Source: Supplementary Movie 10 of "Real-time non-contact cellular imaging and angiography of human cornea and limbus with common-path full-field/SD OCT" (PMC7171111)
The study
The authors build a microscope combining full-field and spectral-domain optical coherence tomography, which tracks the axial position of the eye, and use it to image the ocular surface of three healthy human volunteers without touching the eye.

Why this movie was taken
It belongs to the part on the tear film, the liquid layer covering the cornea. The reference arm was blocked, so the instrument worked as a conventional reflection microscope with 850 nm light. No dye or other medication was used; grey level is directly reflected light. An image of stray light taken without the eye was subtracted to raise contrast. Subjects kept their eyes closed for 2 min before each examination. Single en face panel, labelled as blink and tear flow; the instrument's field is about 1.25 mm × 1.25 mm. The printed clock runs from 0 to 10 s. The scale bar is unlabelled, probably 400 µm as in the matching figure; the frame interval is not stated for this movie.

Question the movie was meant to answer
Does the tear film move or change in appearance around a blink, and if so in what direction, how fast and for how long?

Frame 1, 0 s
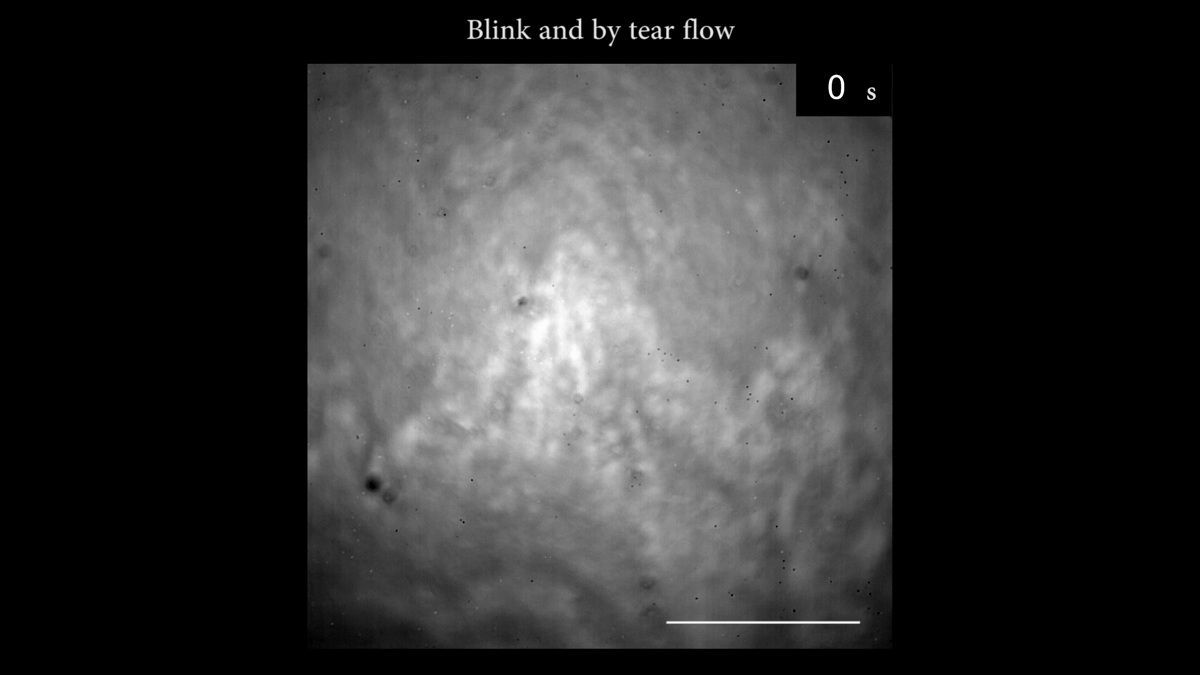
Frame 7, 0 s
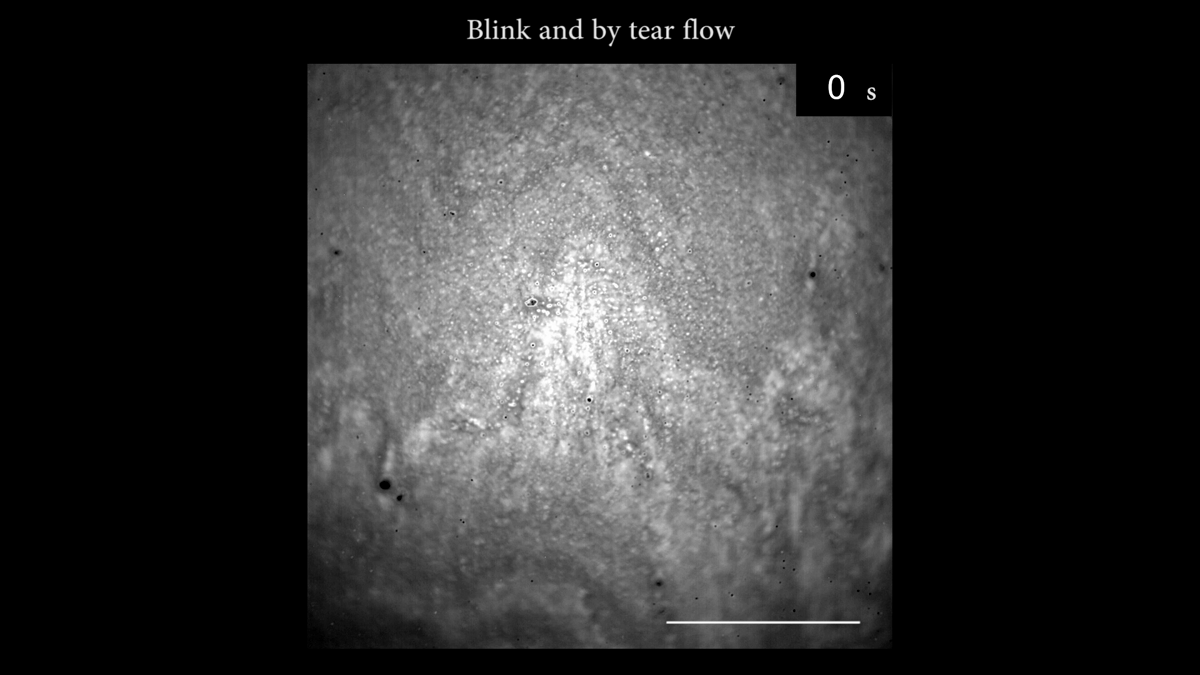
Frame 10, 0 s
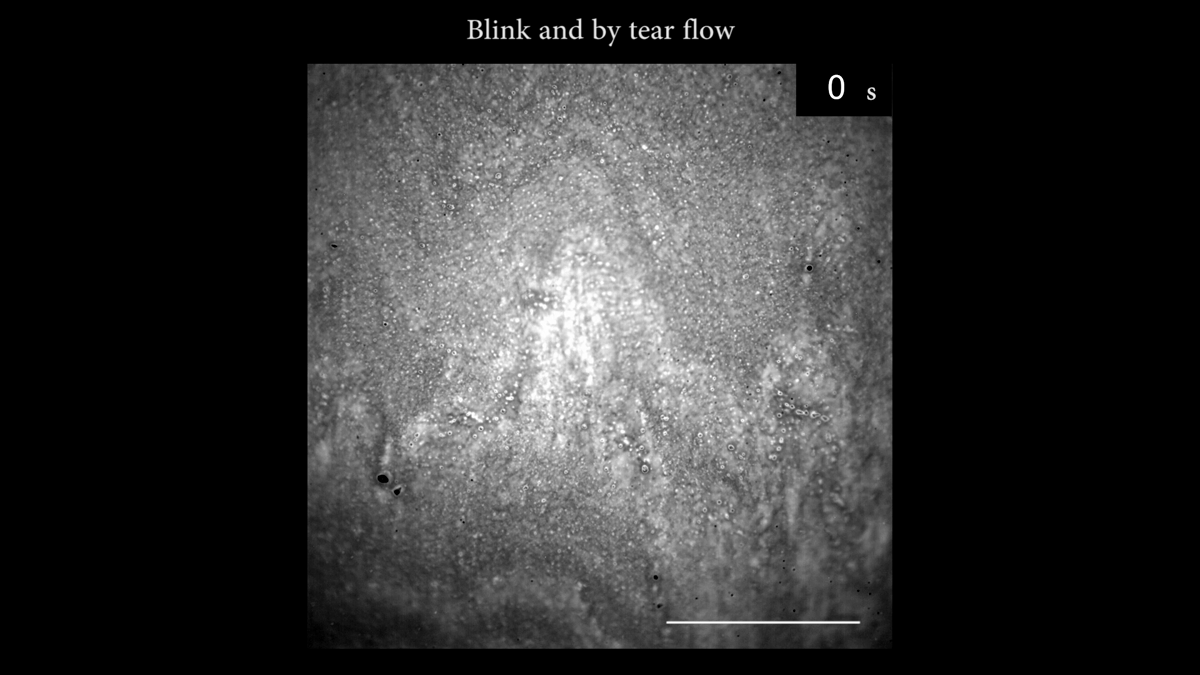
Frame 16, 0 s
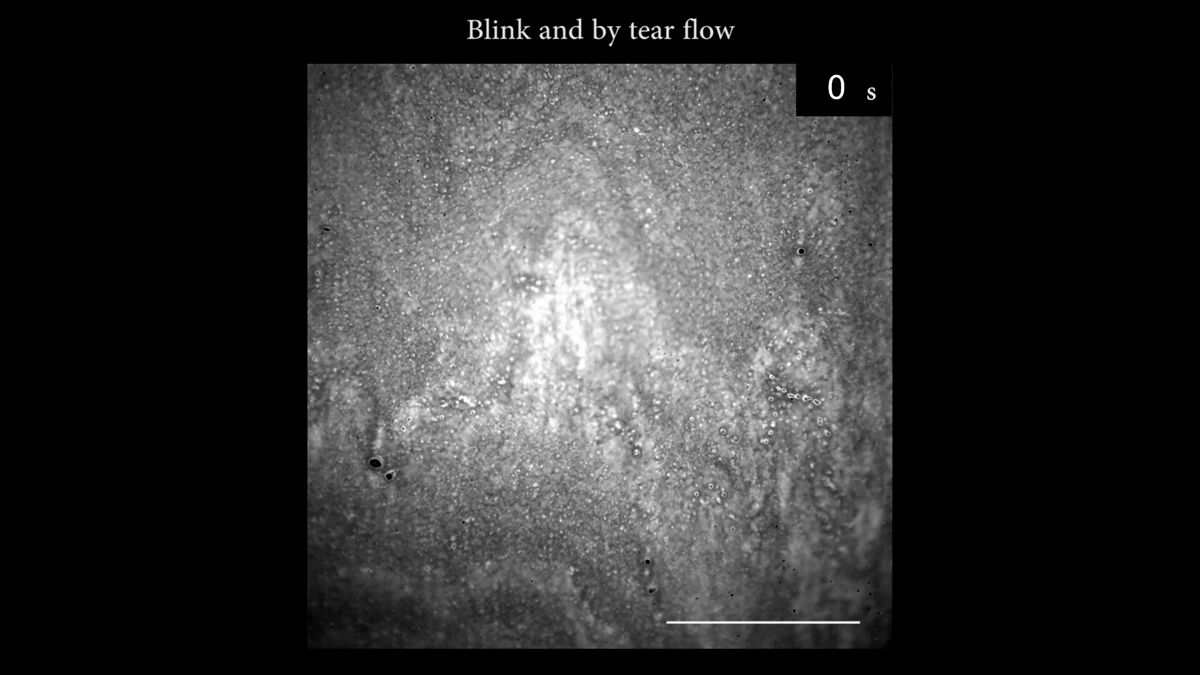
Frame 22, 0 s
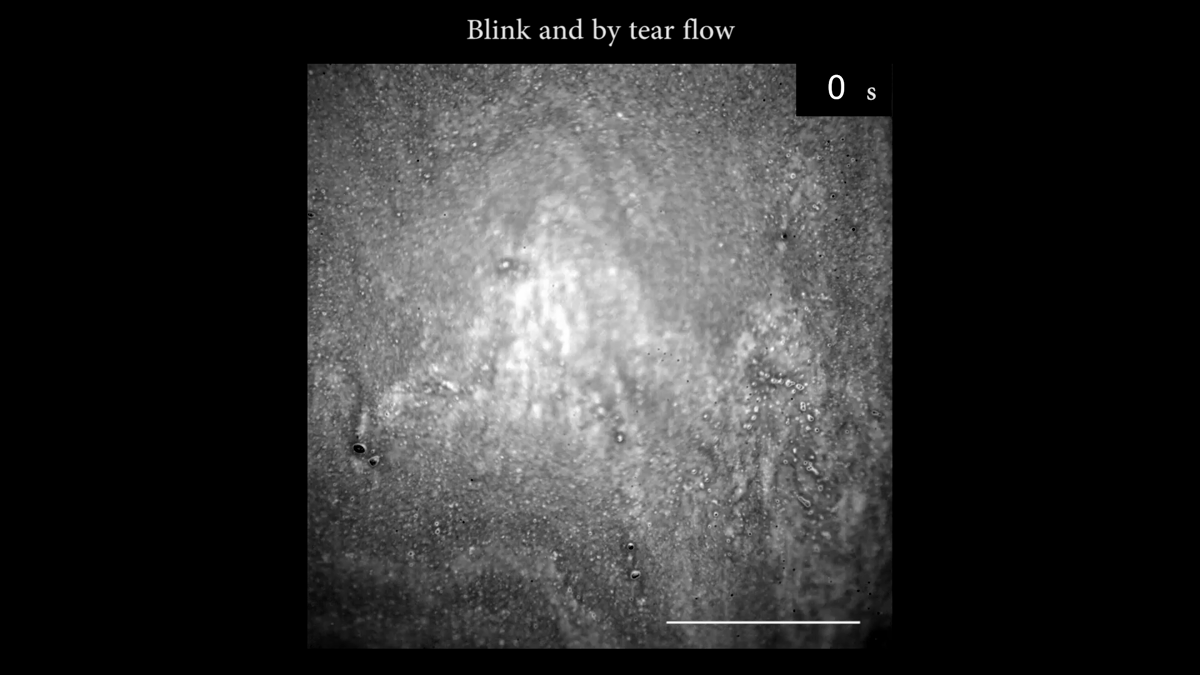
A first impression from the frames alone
The tear film seems to keep a particle-by-particle memory across the blink. Frames: at least six features seen before the blink have counterparts in the same relative order at 6-10 s, although none is in view at 1-2 s. The fine-scale match is the strongest part. The vector from the small dark dot below the bright centre to the ring droplet is nearly the same before the blink (frame 7) and after it (frames 142, 184 and 229): under 5% different across and about 10% shorter vertically. The two members of the lower dark pair also keep their separation. The dark pair returns to within roughly 0.1 mm of its pre-blink place after the film has travelled more than 2 mm. Knowledge: interferometry has already suggested that lipid patterns can survive blinks through concertina-like folding, so the principle is not wholly new. Following individual particles without dye at this resolution would test it far more strictly. Inference: the lid probably compressed and carried this patch down, and the same patch then spread back. It was not replaced by fresh film.

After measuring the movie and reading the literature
Same tear-film patch returns, sheared, after a blink
In one blink of one eye, marker particles and parts of the fine speckle between them left view and came back in the same arrangement, sheared and rearranged in places, so at least part of the visible tear-film surface was moved and returned and was not replaced.

Not testable here: a second full blink, another eye, complete lid closure, or the lid phase itself, which is black. What follows is one blink of one eye.

The tear film is often described as renewed by each blink. Before this blink the field holds dark bodies, a central particle, a droplet row and fine speckle. After a black image, film streams upward, and by 6-10 s a similar arrangement stands in view. Close views pair the landmarks in frames 16 and 229, and the reader's fine vector holds in frames 7, 142 and 229.

Does the speckle match too? In part. Growing a smooth warp from landmarks, 77 of 563 patches agreed with their neighbours; mirrored, inverted, other-region and seven offset starts gave 0-7. One offset start gave 27, which I examined: all 19 of its patches that overlap another image pair agree with that pair, so it had found true matches that my landmark warp missed. Fresh starts on other images gave 88/546, 147/546 and 79/511 against mirrored 0, 13 and 0, and two of them agree with the first warp in 102 of 102 shared patches. Yet at least 73% of patches in each pair do not match. 'Particle by particle' is therefore too strong for the whole field.

The return was not rigid. One body lies 174 um lower, another 173 um higher, and a 40-um pair widened to 56 um and turned 46 degrees. Epithelium on a rotating eye would not do this. Where speckle matches, local area is kept (median 1.00-1.01 in three image pairs) despite a shear of about 0.23, but matching favours low strain. Apparent travel after the blink was about 2.7 mm, with eye movement included. The close return is partly timing: 129 um off at frame 229, 23 um at 310, still drifting.

Seen: the same particles and patches of speckle return, sheared. Untested: that this is lipid layer and not a deeper layer, that the lid compressed it, that it folded. New structures and the unmatched majority leave room for partial renewal. The half-blink film barely moves and is only a positive control.

The source paper's Fig. 7 already shows two of these particle groups before and after this blink and says that they move only from blink to blink. What is left as new is the dense match, the shear and the preserved local area. Persistence of lipid patterns across blinks is an older idea that I know from memory and could not open. This is a useful extension, not a discovery.

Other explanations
1. Features fixed to epithelium, with the eye rotating away and back. Against: two bodies shifted about 173 um in opposite vertical directions and a 40-um pair turned 46 deg and widened. The focus apex stayed within about 50 px in most usable frames 58-229 while the film moved about 560 px, though that fit failed in some frames. About 2-3%; eye movement may still add to total travel.
2. Optics-fixed dust: masked, and matches move. Under 1%.
3. Chance speckle resemblance after flexible warping: largest true null 13/488 against 147/546 for the same image pair; agreement between separately grown warps 102/102. Under 1%.
4. Particles and speckle sit in a deeper mucoaqueous layer and only the lipid on top is fresh. Reflection imaging without depth gating cannot separate these. Not excluded, about 20%.
5. Partial renewal: matched patches return, the rest is new film. Not excluded, about 40%, compatible with the best explanation; unmatched patches could equally be failed warps, as the upper field in pair 16-229 was.
6. Incomplete blink leaving some film unwiped. Not excluded; the paper calls it a blink, distinct from its half-blink, but lid contact is not seen.

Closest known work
PMC7171111 (source, opened) is the nearest: same blink, same left dark pair and droplet group before and after (Fig. 7b-k). Left as new: the dense match, the shear and the local area ratio.
PMC13315710 (opened, in part): opinion review of tear-film formation; particles in the lipid layer as tracers of post-blink upward flow. Same tracer idea; in passages read, no matching across a blink.
PMC3961367 (opened, passages): molecular simulation of lipid film compression and expansion; buckling and persistent aggregates. A possible mechanism at nanometre scale, no imaging.
PMC6211479 (opened, passages): OCT plus interferometry of tear-film thickness and dynamics; no cross-blink matching seen.
PMC7141198 (opened, keyword passages): nothing on cross-blink lipid patterns seen.
From memory, not tested: Bron 2004 and King-Smith interferometry on lipid patterns surviving blinks by folding. Bron 2004 appears only as a reference here; PMC5756679 and PMC4391449 were not in the collection.

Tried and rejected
Unfavourable results: single-pass warp had median correlation 0.349 against about 0.33 in nulls, and only the upper tail differed (10 patches above 0.5 against 0-2). When the learned warp was reused on pair 22-184, raw counts above 0.5 were 28 against 29 for its null, though consistent patches were 50 against 0; a landmark-only restart then gave 45 against 3 in its mirror. Mirror null for 7-292 reached 13 patches. I first suspected that the 27-patch offset null had slid onto the main solution; that was wrong (0 shared patches), and a check showed a real match elsewhere. My first view that matching was confined to a low strip is also withdrawn.
Failed or unstable: blob finder misplaced the second lower dark body in frame 229; by eye it is near (379,514), so that pair is about 27.5 px long against 29.2. Reader's claim of kept separation holds for the lower pair but not the left pair (40 to 56 um). Frame 31-34 displacement hit the search limit. Apex fits unstable in frames 46-52, 115, 310; post-blink strain between nearby frames near zero; one pair (58-64) yielded no patches. All ten literature searches used.

